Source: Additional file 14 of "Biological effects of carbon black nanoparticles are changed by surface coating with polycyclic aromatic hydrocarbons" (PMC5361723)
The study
The authors compare carbon black nanoparticles (Printex 90, "P90") with and without surface-bound polycyclic aromatic hydrocarbons in cell lines, inhaling rats and explanted mouse airways. In the airways they examine ciliary beating, mucus, particle transport and cell death.

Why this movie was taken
It belongs to the explanted trachea experiments. A trachea from a female Balb/c mouse (8 to 12 weeks old) was incubated for 24 h with uncoated P90 at 30 µg/ml. For imaging, tracheae were pinned with the epithelium facing up in HEPES-Ringer solution at 30 °C and viewed with a 20× or 40× water-immersion objective. The picture is greyscale; no fluorescent marker is described for this movie. P90 primary particles are about 16.5 nm across. Single panel with a black border; no clock or scale bar. Recorded at 100 Hz, stated as 1000 images of 640 × 480 pixels; the file holds about 251 distinct frames, so its frame interval is unsure.

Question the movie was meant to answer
After exposure to P90, what can be seen on the tracheal surface, and how do the cilia and any visible material there move?

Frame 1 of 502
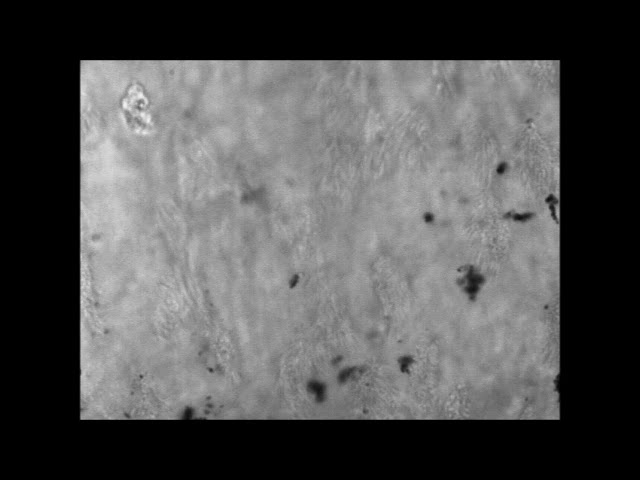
The mouse tracheal lining is a sheet in which multiciliated cells sit among non-ciliated cells, mostly secretory club cells in this species. In healthy airways each ciliated cell carries a couple of hundred cilia driven by axonemal dynein. Their coordinated strokes push fluid, mucus and trapped particles toward the larynx. Here the explant has spent 24 h with bare carbon black, and the movie asks whether the cilia still beat and whether they can still move the material on the surface.

The epithelium still carries cilia: patches of fine, hair-like striations and granular texture, the ciliary tufts, alternate with smoother areas that are probably the apices of non-ciliated cells. Carbon absorbs light, so the dark, irregular bodies scattered over the surface are most likely P90. Single 16.5 nm particles could not be resolved, so each must be an agglomerate of very many, perhaps held together by mucus or protein. Some are sharp and others blurred, which suggests that they lie at different heights, some close to the cilia and others above or below. A bright, granular, refractile body is probably a shed or dying cell, or a macrophage. One still cannot show whether the cilia beat or whether any agglomerate is free or stuck.

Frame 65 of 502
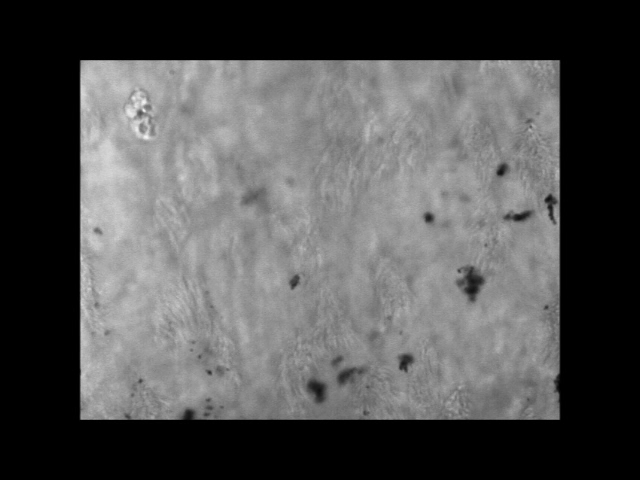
The cilia are beating, so 24 h with bare P90 has not stopped them: the hair-like striations of the tufts change shape and orientation repeatedly while the tissue beneath holds still. Frame by frame, the tufts cycle about once every two to four frames, and separate patches keep different rhythms, so the ciliated cells in view do not share one beat frequency. True rates could be higher if the recording undersamples the beat.

The beating is not clearing the large carbon clumps, though. They keep their places and outlines, even those beside active tufts, with at most slight rocking. They are probably held by sticky mucus or adhere to cell surfaces, because free particles in a working ciliary current should drift.

The refractile body behaves differently. It stays nearly still until about frame 46, then within a few frames shifts a fraction of its length and shows a new arrangement of rounded, vesicle-like contents; by frame 65 it has started to swing back. So sudden and partly reversed a change suggests that cilia or flow tilted a loosely tethered cell or cell cluster, rather than that it crawled or remodelled itself.

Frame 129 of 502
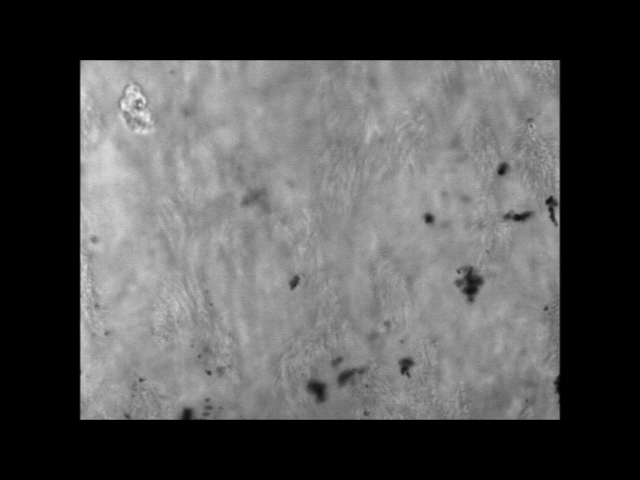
The cilia keep beating, and the surface can carry a loose particle even though it holds the clumps. A fine, sharp carbon speck comes into view near the edge of the field at about frame 72, passes the refractile body and drifts toward the large blurred agglomerate without evident reversal. It covers roughly twice the length of the largest agglomerate by frame 129. It is probably untethered in the fluid over the tufts and carried by ciliary flow, though a bath current could also move it. The large agglomerates meanwhile stay put.

A blurred speck near the opposite margin, beside the smoother area, shows how motion and transport can come apart. It swings by roughly twice its own width, goes in and out of focus, and makes no clear net progress. Its rhythm, about one cycle in three frames, is that of the adjoining tuft, so it is probably caught on ciliary tips or on mucus that they pull.

The refractile body swings back, and by about frame 105 its vesicle-like contents have nearly the arrangement they had at the start. It was therefore tilted and then righted, as expected of a cell or cluster on a flexible attachment.

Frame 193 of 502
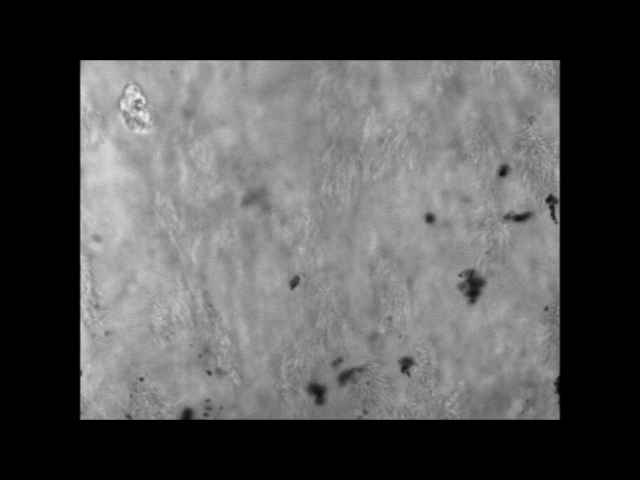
The cilia are still beating, and much of the carbon is mechanically coupled to them without being carried away. The lower agglomerate rocks slightly at about 0.28 cycles per frame, the rhythm of the tuft beside it. The rounded agglomerate beyond the upper tuft bobs faster, close to the rhythm of its own neighbouring tuft. Such different local rhythms cannot come from shaking of the whole trachea. Probably the cilia tug on each clump directly or through mucus that stretches and recoils.

The largest agglomerate, at the end of an active tuft, also slips abruptly at about frames 133 to 134. It moves by less than a tenth of its length, keeps its outline and does not return within the interval, so its attachment yields a little as well as stretching. The elongated aggregate barely moves and is probably held more firmly.

Within the tuft above the largest agglomerate, a fine carbon speck appears at slightly different positions and sometimes disappears, as expected if it rides on a cilium and moves out of focus. The blurred speck near the opposite margin keeps swinging without escaping. The free speck is lost near the large blurred agglomerate at about frame 139. The refractile body changes only modestly.

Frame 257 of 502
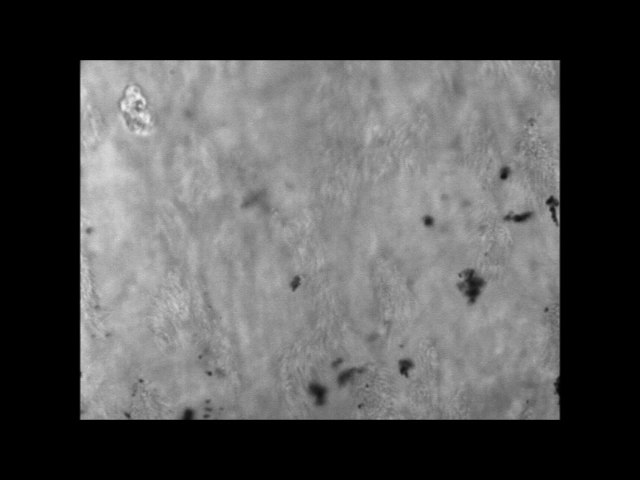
The cilia keep beating, but near the clumps their work still goes mostly into back-and-forth motion. The clearest evidence is a fine carbon speck between the central tuft and the lower agglomerate. It moves to and fro roughly along the axis of the tuft, over about twice its own width, reversing nearly every frame or two and ending only slightly from where it began. Its rhythm, about 0.45 cycles per frame, matches that of the central tuft. It is therefore probably carried on the power and recovery strokes, stuck to cilia or held by mucus that they pull. The speck in the tuft above the largest agglomerate likewise reappears at shifting positions, and the blurred one near the opposite margin still swings.

The largest and the elongated agglomerates end in nearly the same places, while the rounded one and the refractile body end a small fraction of their width away. The compact clump between the elongated aggregate and the central tufts also starts to move farther than the tissue around it. Such unequal displacement fits attachments of different stiffness, but creep and rocking cannot yet be told apart. Nothing here distinguishes altered mucus from adhesion to cells.

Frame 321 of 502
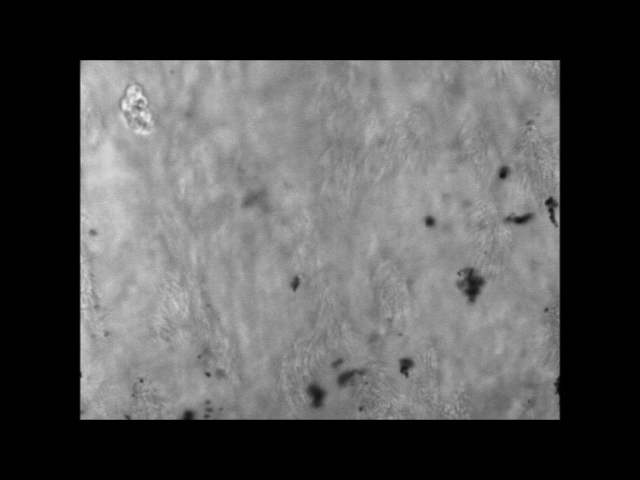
The cilia are still beating, and the larger carbon remains agitated but uncleared. The tuft above the largest agglomerate and its neighbour toward the centre both redraw their striations continually, while the largest agglomerate keeps its outline and place.

The fine speck between the central tuft and the lower agglomerate makes repeated excursions toward the tuft and returns, again at that tuft's own rhythm of about 0.44 cycles per frame. This supports attachment to moving cilia or an elastic tether: a speck carried by one-way flow would have left long ago, whereas a mucus strand or ciliary tip would keep pulling it back. The blurred speck near the opposite margin likewise swings by about twice its width, in step with the rate of the cilia beside it, without escaping.

The rounded clump beyond the upper tuft keeps the small offset it gained before rather than swinging back, so that shift was probably a slight slip of its attachment. The whole tissue also drifts slowly in the same direction, which accounts for part of the small shifts of the elongated aggregate and other clumps. What holds the carbon, mucus or direct adhesion, remains unresolved.

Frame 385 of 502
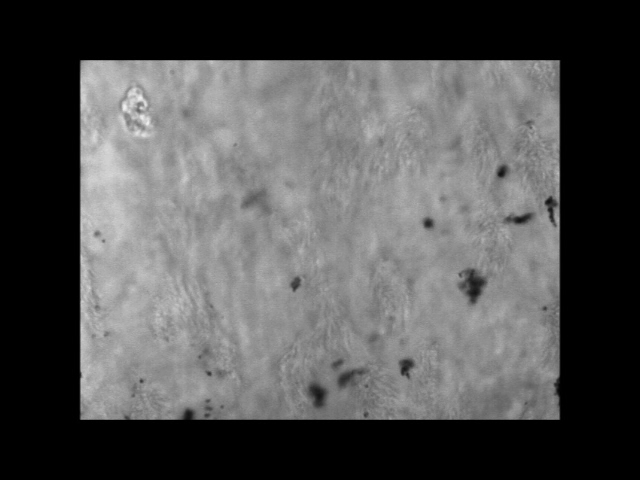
The surface again accompanies real particle movement, for the smallest carbon. A fine, sharply focused speck comes into view near the edge of the field soon after the interval starts, by about frame 326. It drifts toward the large blurred agglomerate with no sustained reversal, covering about twice the length of the largest agglomerate by frame 385. It takes nearly the same lane, in the same direction and at a similar speed, as the free speck seen between frames 72 and 139. A repeated path is more telling than a single one. It fits a steady stream over the epithelium, probably driven by cilia since it runs roughly along many of the tufts' striations, although a bath current could also repeat itself.

The tufts keep beating, and the largest and rounded agglomerates shift only slightly, about as far as the tissue itself drifts, so they remain held. The compact clump between the elongated aggregate and the central tufts creeps about three times as far, probably on a weaker attachment. The blurred speck near the opposite margin continues to swing. From about frame 369 a finer one is visible touching it and swinging with it, perhaps a fragment that has turned into view or is coming loose.

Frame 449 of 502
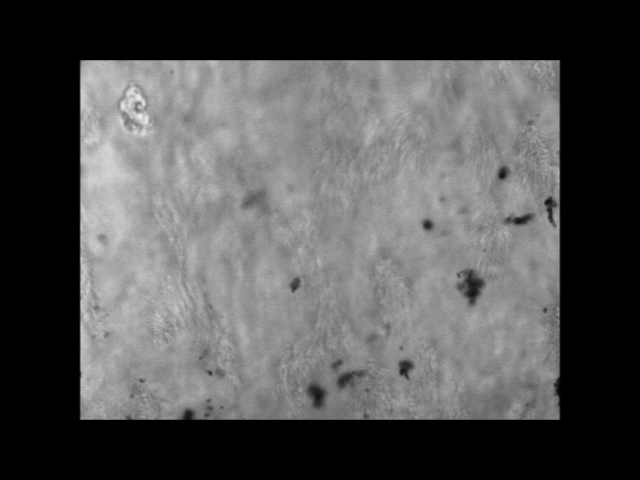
The ciliated surface sustains both kinds of particle behaviour: free drift of the finest carbon and trapped agitation of the rest. The free speck drifts onward for almost the whole interval, passes beside the large blurred agglomerate without being caught, and is lost at about frame 447. It probably left focus or was lost against the tissue, so its clearance cannot be claimed. From about frame 430 a fainter speck near the opposite margin creeps crosswise to that lane, which suggests that flow over this surface is not uniform.

The fine speck beside the blurred one near the opposite margin stays with it. It dims, is hidden at times, and lies farther off by the end, as if a fragment were slowly separating while both keep swinging.

The speck above the lower agglomerate keeps moving along the adjoining tuft and returning, at the rate of the central cilia. This strengthens the case for elastic tethering or attachment to cilia. The tufts keep redrawing their striations, yet the largest, elongated and rounded agglomerates hold their places apart from slight shifts. Only the compact clump between the elongated aggregate and the central tufts creeps visibly farther than the tissue. Ciliary motility therefore persists without clearance of these clumps, probably because their attachments resist the local forces; whether mucus or adhesion holds them is still unresolved.

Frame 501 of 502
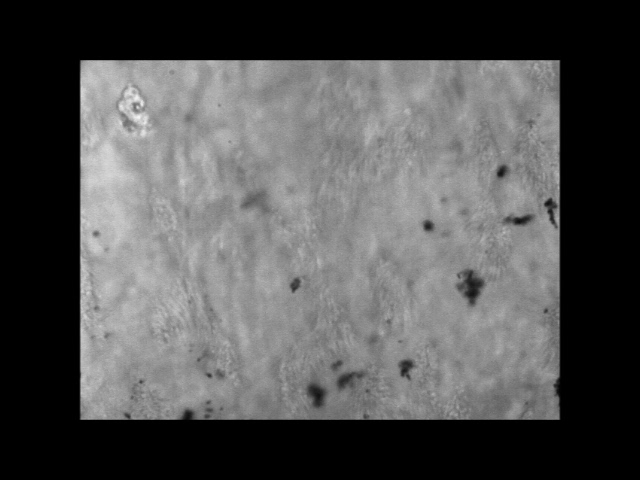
The epithelium ends the recording much as it began: the cilia are still beating and the larger carbon clumps are still held. The tufts keep redrawing their striations at their separate rhythms, yet the largest, elongated and lower agglomerates keep their places and outlines. The fine speck above the lower clump makes further brief excursions along the adjoining tuft and returns, and one speck shows only momentarily in the tuft above the largest agglomerate, consistent with tethering and movement through focus.

Two more free specks follow the lane of the earlier ones between the refractile body and the large blurred agglomerate. The first is clear from about frame 470 and the second from about 490, and both drift in the same direction at a similar speed. That makes at least four in one lane and none seen going back, which favours a steady stream. The crosswise speck near the opposite margin fades during this interval. The blurred speck there still swings at its tuft's rhythm, with the finer one now clearly apart from it. The refractile body shifts slightly and its lower part changes shape late in the interval.

Beating thus persists after bare P90, while retention seems to depend on attachment. Without an unexposed trachea or a verified frame interval, this movie cannot show whether P90 slowed beating or impaired clearance.

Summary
Multiciliated cells in the tracheal lining move surface fluid, mucus and trapped particles by dynein-driven beating. In this explant, after 24 h with P90, cilia beat from frame 1 to 501. Tufts cycle about once every two to four frames, each patch at its own rate. Frame numbers serve as times because the true interval is unsure.

Large carbon agglomerates keep their outlines and mostly drift with the tissue, which moves about a tenth of the largest agglomerate's length. On top of this, the lower clump rocks at the rhythm of its neighbouring tuft and follows it as it slows (frames 66–129) and recovers. Fine specks near tufts swing and return at local ciliary rhythms, as expected if cilia or mucus hold them. At least four free specks drift the same way along one lane (72–139, 326–447, and two from about 470 and 490 to the end). Ciliary work thus mostly agitates the clumps, while the finest loose carbon is transported, probably by cilia.

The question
The movie answers this largely. It shows a ciliated surface carrying dark agglomerates, most likely P90, fine specks and a refractile cell-like body. Cilia beat throughout. Large clumps stay essentially in place (compare frames 1, 257 and 501), small attached specks swing in place, and a few free specks travel. In healthy submerged mouse trachea, cilia carry particles toward the larynx without a continuous mucus layer, and occasional mucus patches drag trapped ones along [PMC2654158]; mucus itself is not identifiable here. If the frames evenly sample the stated 10 s, tufts would beat at roughly 12 to 25 Hz, but timing and possible undersampling leave this tentative. The companion movie at 10 µg/ml also shows agglomerates rocking in place; it too is exposed, so no effect of P90 on beating or transport can be judged.

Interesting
First, the compact clump between the elongated aggregate and the central tufts moves about three quarters of its width over the movie. Tissue drift accounts for half; the remainder, about a third of its width, develops mainly after frame 257. It may be sliding in slow mucus or on a weak attachment. I am fairly sure of the movement, unsure of the cause. Drift-corrected tracking with labelled mucus would test it.

Second, clumps and specks share the rhythm of the tuft beside them, so beating can continue without clearing attached carbon. I am confident of the coupling, less so of its nature: direct sticking to cilia or elastic mucus. In cystic fibrosis pigs, particles on elastic mucus strands recoil in a related way [PMC9060506]. Tracking before and after a mucolytic such as DTT should release mucus-held specks, provided beating is unchanged, but leave cell-bound ones.

Third, the refractile body tilts abruptly at frames 46–52 and regains nearly its first arrangement by about 105; its lower part changes again near the end. It could be a shed cell on a flexible attachment, a dying cell or a macrophage. Confidence in its identity is low. Viability dyes, a macrophage marker and z-stacks would separate these.

